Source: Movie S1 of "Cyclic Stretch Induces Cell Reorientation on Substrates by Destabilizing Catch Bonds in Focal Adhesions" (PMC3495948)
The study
The authors build a minimal theoretical model of one contractile stress fibre (a bundle of actin and myosin) held to an elastic substrate by two focal adhesions, and use it to ask how adherent cells respond when the substrate is stretched rhythmically along one axis. The work is mainly theory; this is its only movie.

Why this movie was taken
It gives a live view of stress fibres in an adherent cell under cyclic stretch, to set beside the model. The text gives a stretch amplitude of 8% and a relatively stiff substrate (of order MPa). One fluorescence channel is shown in cyan, in which stress fibres are visible; the fluorescent marker, cell type, stretch frequency and direction of stretch in the image are not stated in the text available. Single panel, 45 frames, with a printed clock from 0 to 220 min (about 5 min per frame if evenly spaced). Scale bar 50 µm.

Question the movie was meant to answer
What, if anything, happens to the length, direction and arrangement of the stress fibres, and to the cell's outline, while the substrate is cyclically stretched?

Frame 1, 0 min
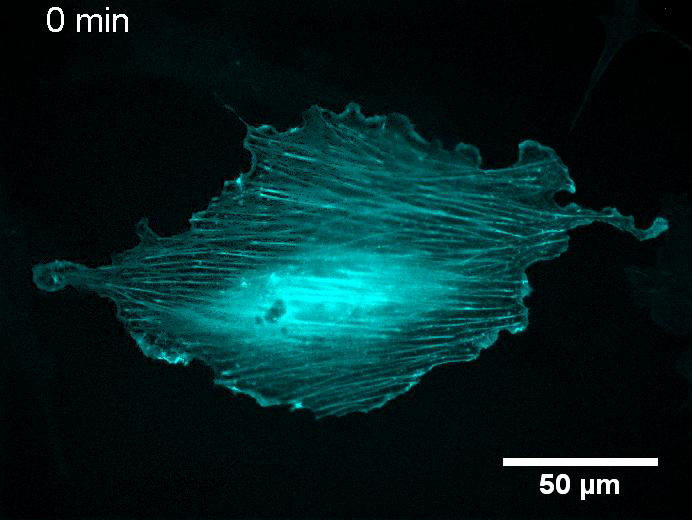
This adherent cell holds itself under tension with stress fibres, bundles of actin filaments crosslinked by α-actinin and pulled by myosin II. In such cells the fibres usually end at focal adhesions, where integrins and their adaptor proteins pass the force to the substrate. Fibres and adhesions both turn over within minutes and are sensitive to load, so a fibre persists only while its tension and its anchors suit each other. Cyclic stretch perturbs that balance by repeatedly lengthening and relaxing any fibre lying along the stretch axis. The experiment asks whether fibres then hold, shorten, disassemble or turn, and whether the cell outline follows.

At the start the cell is well spread and strongly polarised, about 200 µm between the tips of its two tapering processes and 100 µm across. Dozens of nearly parallel fibres run along this long axis, fanning slightly and converging into the processes, so contractile tension is probably directed mainly lengthwise. Small ruffles and bright patches along the margin suggest active actin assembly. The brighter centre is probably the thicker cell body around the nucleus, where out-of-focus label adds up, and the dark spots there are probably vacuoles. The label is presumably on actin; adhesions are not separately marked, and the stretch direction is not given.

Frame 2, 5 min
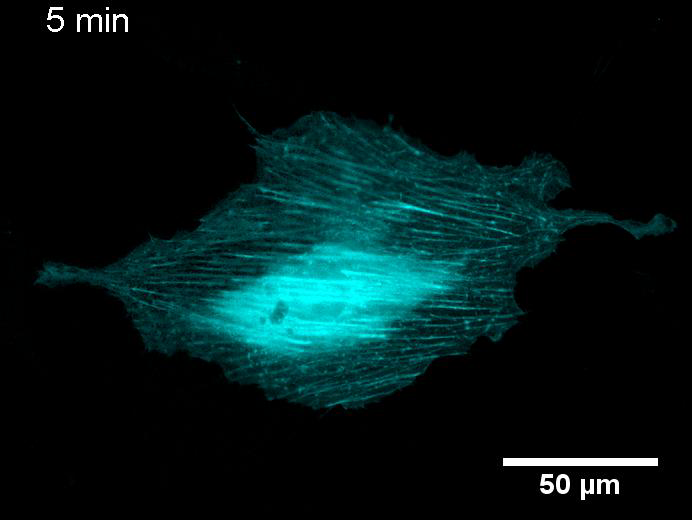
The cell's first response is at its margin: within about 5 min it stops ruffling and pulls in, losing about 10% of its area, while the stress fibres keep their lengthwise direction. The curled ruffles and bright marginal patches are gone, the rounded tip of one process has collapsed to a narrow, ragged end, and the edge is now thin with small spikes and shallow concave arcs. That fits a loss of Arp2/3-driven branched actin assembly, which Rac supports, with contractility now outweighing protrusion. In U2OS cells, cyclic stretch applied in all directions caused retraction to about 80% of the original area within 5 min [PMC2930005], so this may be a general early response to stretch. A fall in Rac or rise in RhoA activity could drive it, but neither is reported here.

The fibres still converge into both processes, so most anchors have evidently held. Small puncta now dot the thin periphery, perhaps actin clusters or fragments of fibres. The cell body looks brighter and more compact, which could mean it has contracted and thickened, but neighbouring cells have also faded, so focus or display contrast may contribute.

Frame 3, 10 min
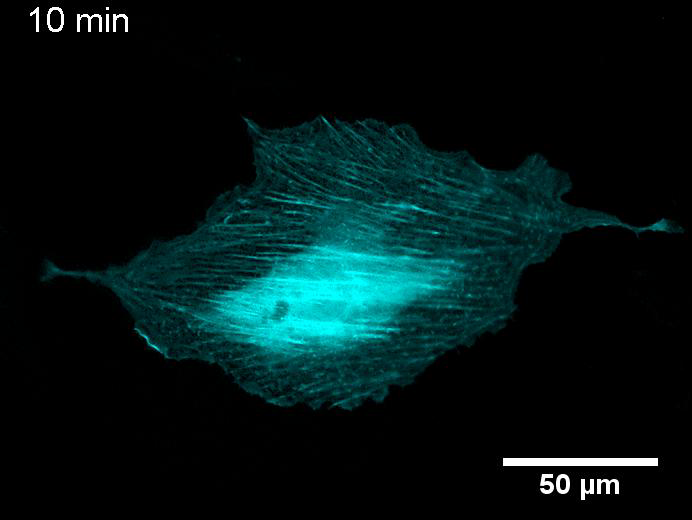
The stress fibres themselves now begin to change: the cell seems to be losing part of its lengthwise array while fibres near one flank take a more oblique course. Toward the longer process and along the opposite flank, fibres that were long and continuous are now faint, short or broken, and few can be followed into the neck of that process. Disassembly or severing under repeated loading would explain this, perhaps with myosin and crosslinkers lost from the bundles, although softer focus there could exaggerate it. The central fibres keep their direction.

Under the flank with the oblique fibres, several now lie clearly steeper to the long axis. Five minutes is long enough either for old fibres to pivot as their anchors slip or for new ones to assemble, and these frames cannot separate the two. Both processes have thinned, yet their tips remain attached. A bright rim and small lobes have returned to parts of the margin, so the earlier loss of edge activity was only temporary.

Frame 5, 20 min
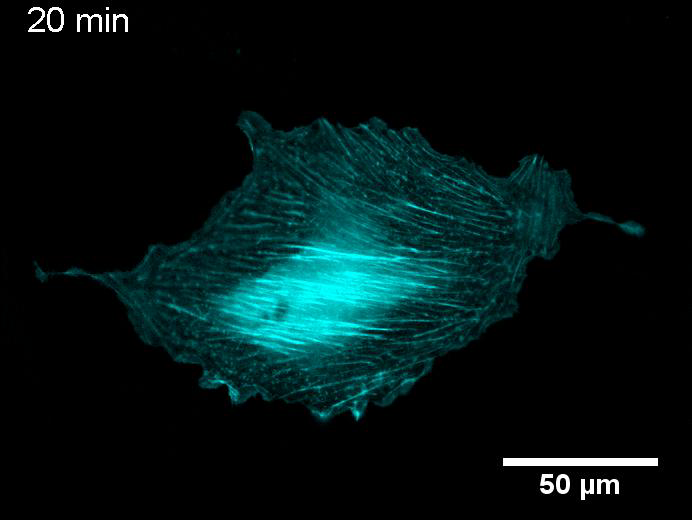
The cell is now giving up one lengthwise anchor and building fibres across its axis. The tip of the longer process, still attached at 10 min, retracts by about 10 µm, with more of the withdrawal after 15 min. Its adhesions have probably slipped or partly released, although a thin strand remains. At the base of this process, the cell margin broadens into lobes crossed by fibres nearly perpendicular to the long axis. They are first evident at 15 min and clearer at 20, where few fibres, mostly lengthwise, were visible before. So large and local a change in angle favours new assembly between lateral anchors over pivoting of old bundles, but does not prove it.

Fibres under both flanks are more oblique, whereas the central fibres remain lengthwise. Many bundles now look sharper, so soft focus probably exaggerated the loss noted at 10 min. Ruffles and pointed lobes have regrown along one flank, showing that actin-driven protrusion has resumed sideways, perhaps supplying new adhesion sites for crosswise fibres.

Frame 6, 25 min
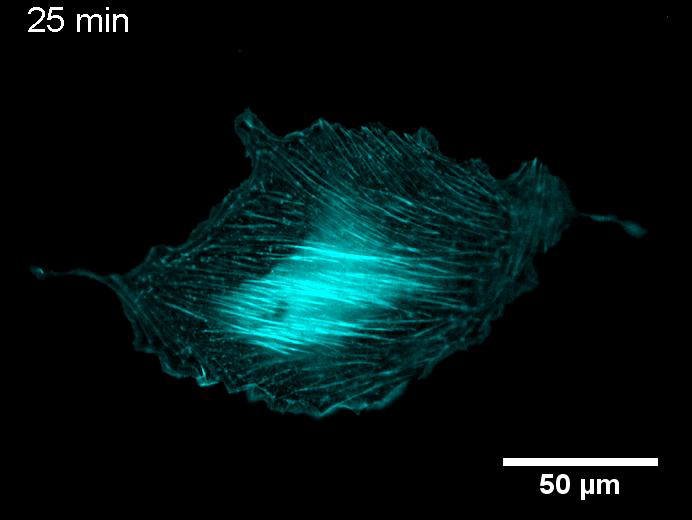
The cell is extending its crosswise and oblique fibre network from the margins while the central lengthwise bundles hold. At the base of the longer process, the near-perpendicular fibres now form a denser, more continuous band, and a new lobe has spread beside it. Along the flank on the same side as this band, oblique fibres are clearer and can be followed toward the cell body, though sharper focus probably contributes. The periphery may remodel first because its bundles are thinner and its adhesions younger; the thick central bundles may be better anchored, or may simply turn over more slowly.

Both process tips hold almost still, so the retraction seen by 20 min has paused and their remaining adhesions still carry load. Along the opposite flank, the pointed lobes have given way to a smoother, folded rim. The edge there is remodelling within minutes, probably through cycles of protrusion and withdrawal, without clear net spreading.

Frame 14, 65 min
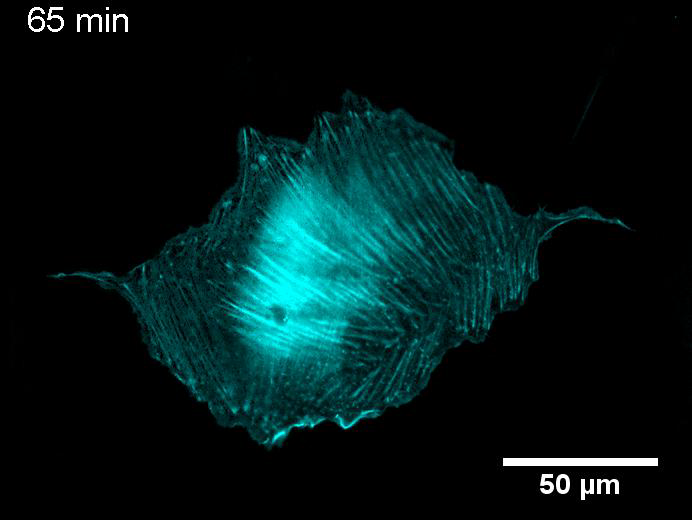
The cell is now rebuilding most of its contractile array away from its original axis, apparently by two routes. Beside the shorter process, oblique fibres already line one margin by 30 min. They spread inward as the lengthwise fibres there shorten and fade to puncta by 45-50 min, and closely spaced steep fibres fill the area by 60 min. That sequence suggests disassembly of the old set and growth of a new one from the margin. The central bundles shorten, lose their reach toward the longer process and tilt progressively, reaching about 30° from their starting direction, so they were slower to yield rather than permanently stable; sliding anchors or piecemeal replacement could both explain this.

Fibres under the two flanks lean in opposite directions, each about 60-65° from the starting direction, and meet in a chevron toward the longer process. If stretch runs roughly lengthwise, as seems likely, the mirrored tilts reduce cyclic strain along each fibre.

The outline follows: the cell widens from about 100 to 117 µm, while both tips retract roughly 5 µm, the shorter process mainly after 55 min. Lateral protrusion probably supplies anchors for the new fibres as the lengthwise ones weaken.

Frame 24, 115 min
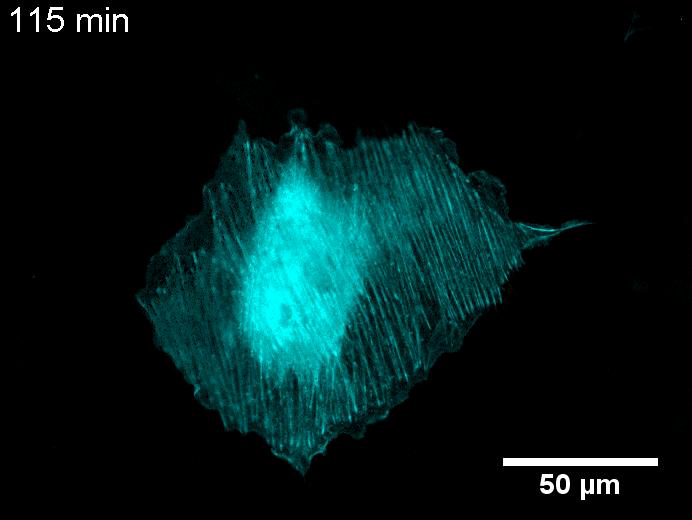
The cell has now resolved its chevron into one nearly uniform array and given up most of its old long axis. The central bundles, about 30° from their starting direction at 65 min, tilt progressively to about 75°, most steeply before 90-100 min. They remain recognisable as an ordered set, which favours sliding anchors or gradual piecemeal replacement over wholesale collapse. The flank that leaned the opposite way also turns in steady steps: its fibres, still numerous, pass straight through the perpendicular at about 80-90 min and match the rest by 100-105 min. Only a small patch beside the cell body is sparse and curved at 90 min. Pivoting or continuous replacement therefore fits here too, without a phase of general disassembly.

The chevron was therefore transitional. Mirrored tilts would reduce cyclic strain equally if stretch is lengthwise, so crosslinking or mutual alignment with neighbours may have pulled the smaller set over to the larger.

The shorter process retracts steadily by almost 30 µm into a blunt corner, and the other tip by about 13 µm. Cell width barely changes, because one flank recedes about 6 µm while the turning flank advances about 8 µm to a point. With few lengthwise bundles left to load them, the end adhesions probably weakened and released.

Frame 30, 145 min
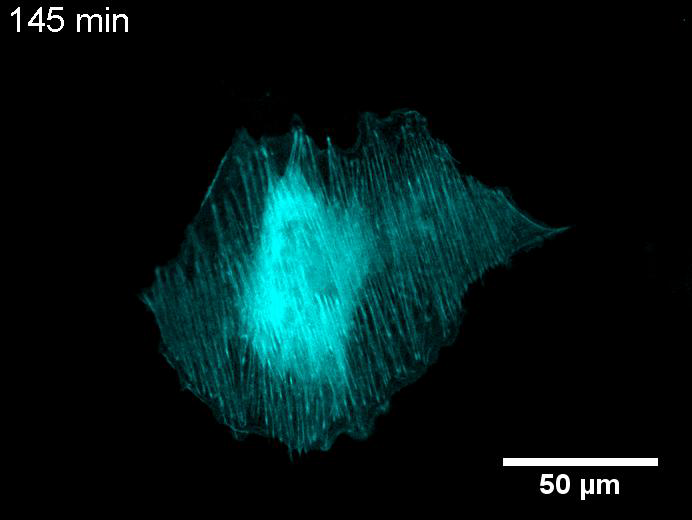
The cell has nearly finished turning its contractile array and now mainly maintains and anchors it. The fibres steepen only slightly, from about 75° to 75-80° from their starting direction, far more slowly than before 115 min. A near-plateau is expected if these fibres feel little cyclic strain, so that load no longer favours their replacement, but the unstated stretch direction leaves this an inference.

The margin still adjusts. The tip of the longer process retracts about 7 µm, mostly by 130 min, while its thread-like neck gives way to a broad taper containing steep fibres. The corner left by the shorter process advances about 4 µm by 125-130 min, then withdraws, so protrusion there fails to restore a process. The lower flank's point lengthens slightly to 135 min, thins to a stalk, then pulls back about 6 µm between 140 and 145 min, leaving short spikes at fibre ends. So abrupt a loss suggests that the adhesion at its tip released under the pull of the crosswise fibres.

Several bundles from the cell body converge on one point of the upper flank, beside concave edge arcs. That point is probably a strong adhesion carrying crosswise tension.

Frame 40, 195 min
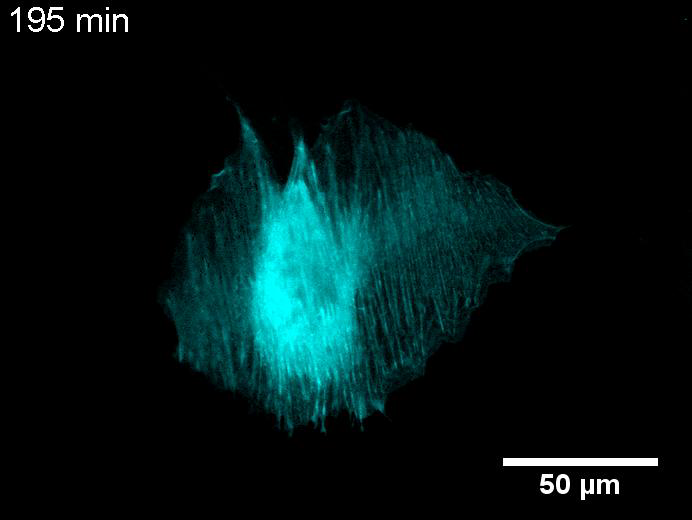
The cell now keeps its turned stress-fibre array and remodels its outline around it. The fibres steepen by only about 6° in 50 min, and a short row of bundle segments persists in the cell body, which supports a near-plateau with a slow continuing turn. Many peripheral fibres look fainter, though focus or bleaching could account for that.

On the upper flank, the thin membrane sheet beside the converging bundles fades from about 150 min and its edge then draws in, opening a notch roughly 15 µm deep by 180 min. The convergence point slips back only about 4 µm, consistent with a strong adhesion. On its other side, a narrow dark cleft separates some of these bundles by about 175-180 min and reaches into the cell body, so the bundles there are parting sideways. Across the notch, a tapered process extends about 12 µm outward along the fibre direction, mainly from 185 min. Tension along both edges probably pulls the membrane in where it lacks anchors, while protrusion near the neighbouring anchor builds the new process.

The shorter-process corner recedes about 6 µm and the lower margin about 8 µm, leaving spikes at fibre ends, probably where adhesions resist withdrawal. The longer process's tip holds, so outline reorientation remains incomplete.

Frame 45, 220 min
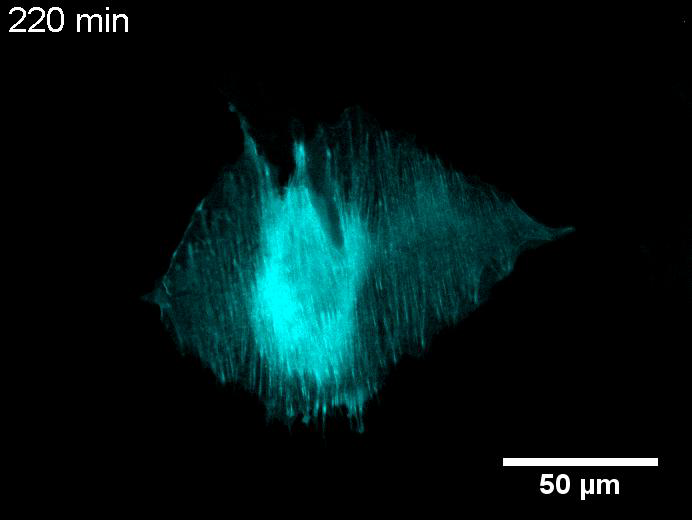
The cell holds its crosswise array to the end, while tension keeps redistributing among its anchors. Fibre direction hardly changes in these 25 min, and both processes on the upper flank keep their tips, so the near-plateau persists.

Within the cell body, the narrow cleft between bundles, which lies nearly along the fibres, becomes a distinct slit from about 200-205 min and widens to roughly 20 by 5 µm. The slit still carries some label, so the cell has probably thinned or lost actin there as neighbouring bundles moved further apart, rather than opening right through. Sideways tension with few crosslinks could do this.

The shorter-process corner regrows about 5 µm, mostly by 210 min, and ends as a point beside a smooth, actin-lined arc, probably a contractile edge pulled taut between adhesions. The lower margin beside the longer process recedes several micrometres. The longer process's tip holds, so the cell, now about 140 µm long versus 200 at the start, has shortened along its old axis but realigned its outline less completely than its fibres.

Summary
Stress fibres carry myosin-driven tension between adhesions, and both turn over within minutes, so a cell can rebuild its load-bearing array when the load changes. At 0 min this cell held a lengthwise array reaching into two tapering processes. By 5 min its margin stopped ruffling and drew in, recovering partly from 10 min. Steep fibres appeared first in the periphery, near the longer process by 15-20 min and along one margin beside the shorter process by 30 min. The latter spread inward as lengthwise fibres faded by 45-50 min, and filled that end by 60 min. Central bundles held until about 25 min, then shortened and tilted to about 30° by 65 min and 75° by 115 min. A transient chevron at 65 min resolved into one array by 100-105 min, as the oppositely leaning flank turned through the perpendicular. Fibre direction then nearly plateaued, creeping about 9° further by 220 min. Most of the shortening of the old axis, from about 200 to 140 µm, came between 65 and 115 min, when few lengthwise bundles remained to load the end adhesions.

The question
The movie answers partly. Direction is clear: comparing 0, 65, 115 and 220 min, the fibres turn from lengthwise to about 75° and finally 80-85° from their starting direction, with only slow change after 115 min. Arrangement passes from one parallel array, through a chevron, to another parallel array. Central bundles visibly shorten by 65 min, but overlapping ends and changing focus prevent reliable measurement of fibre length. The outline follows later and incompletely: the cell becomes rounder and the shorter process is lost, but the longer process's tip still points along the old axis. In fibroblasts too, cell shape follows the actin bundles with a delay of hours [PMC3241701]. Without the stretch direction or an unstretched control, the movie cannot show that fibres avoid stretch or that stretch caused the turn.

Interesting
1. The bright, thick cell body changes direction ahead of its fibres and in the opposite sense. Between about 25 and 65 min its long axis swings from about 25° to 75° on one side of the old axis, while central bundles tilt about 30° on the other; a vacuole within it hardly moves. So it is probably reshaped, withdrawing lengthwise and spreading crosswise, rather than turned as a unit with the bundles. Confidence is moderate, because out-of-focus label contributes; a nuclear marker and disruption of nucleus-actin linkers would test whether the nucleus turns.

2. One tilt wins after the chevron. Mirrored tilts should be equivalent under lengthwise stretch, yet the smaller set passes steadily through the perpendicular to join the larger, so the perpendicular is no strong barrier. Crosslinking or neighbour alignment may choose between them. The transition is clear but its cause is a guess. Tracking photoactivated actin and adhesions would separate pivoting from reassembly; reducing α-actinin would test crosslinking.

3. The cleft between crosswise bundles, present by 175-180 min and widening to a slit from 200-205 min, suggests weak sideways cohesion. Thinning seems more likely than a hole, with low-to-moderate confidence. A membrane marker with z-stacks would distinguish them, and myosin inhibition would test whether tension widens it.

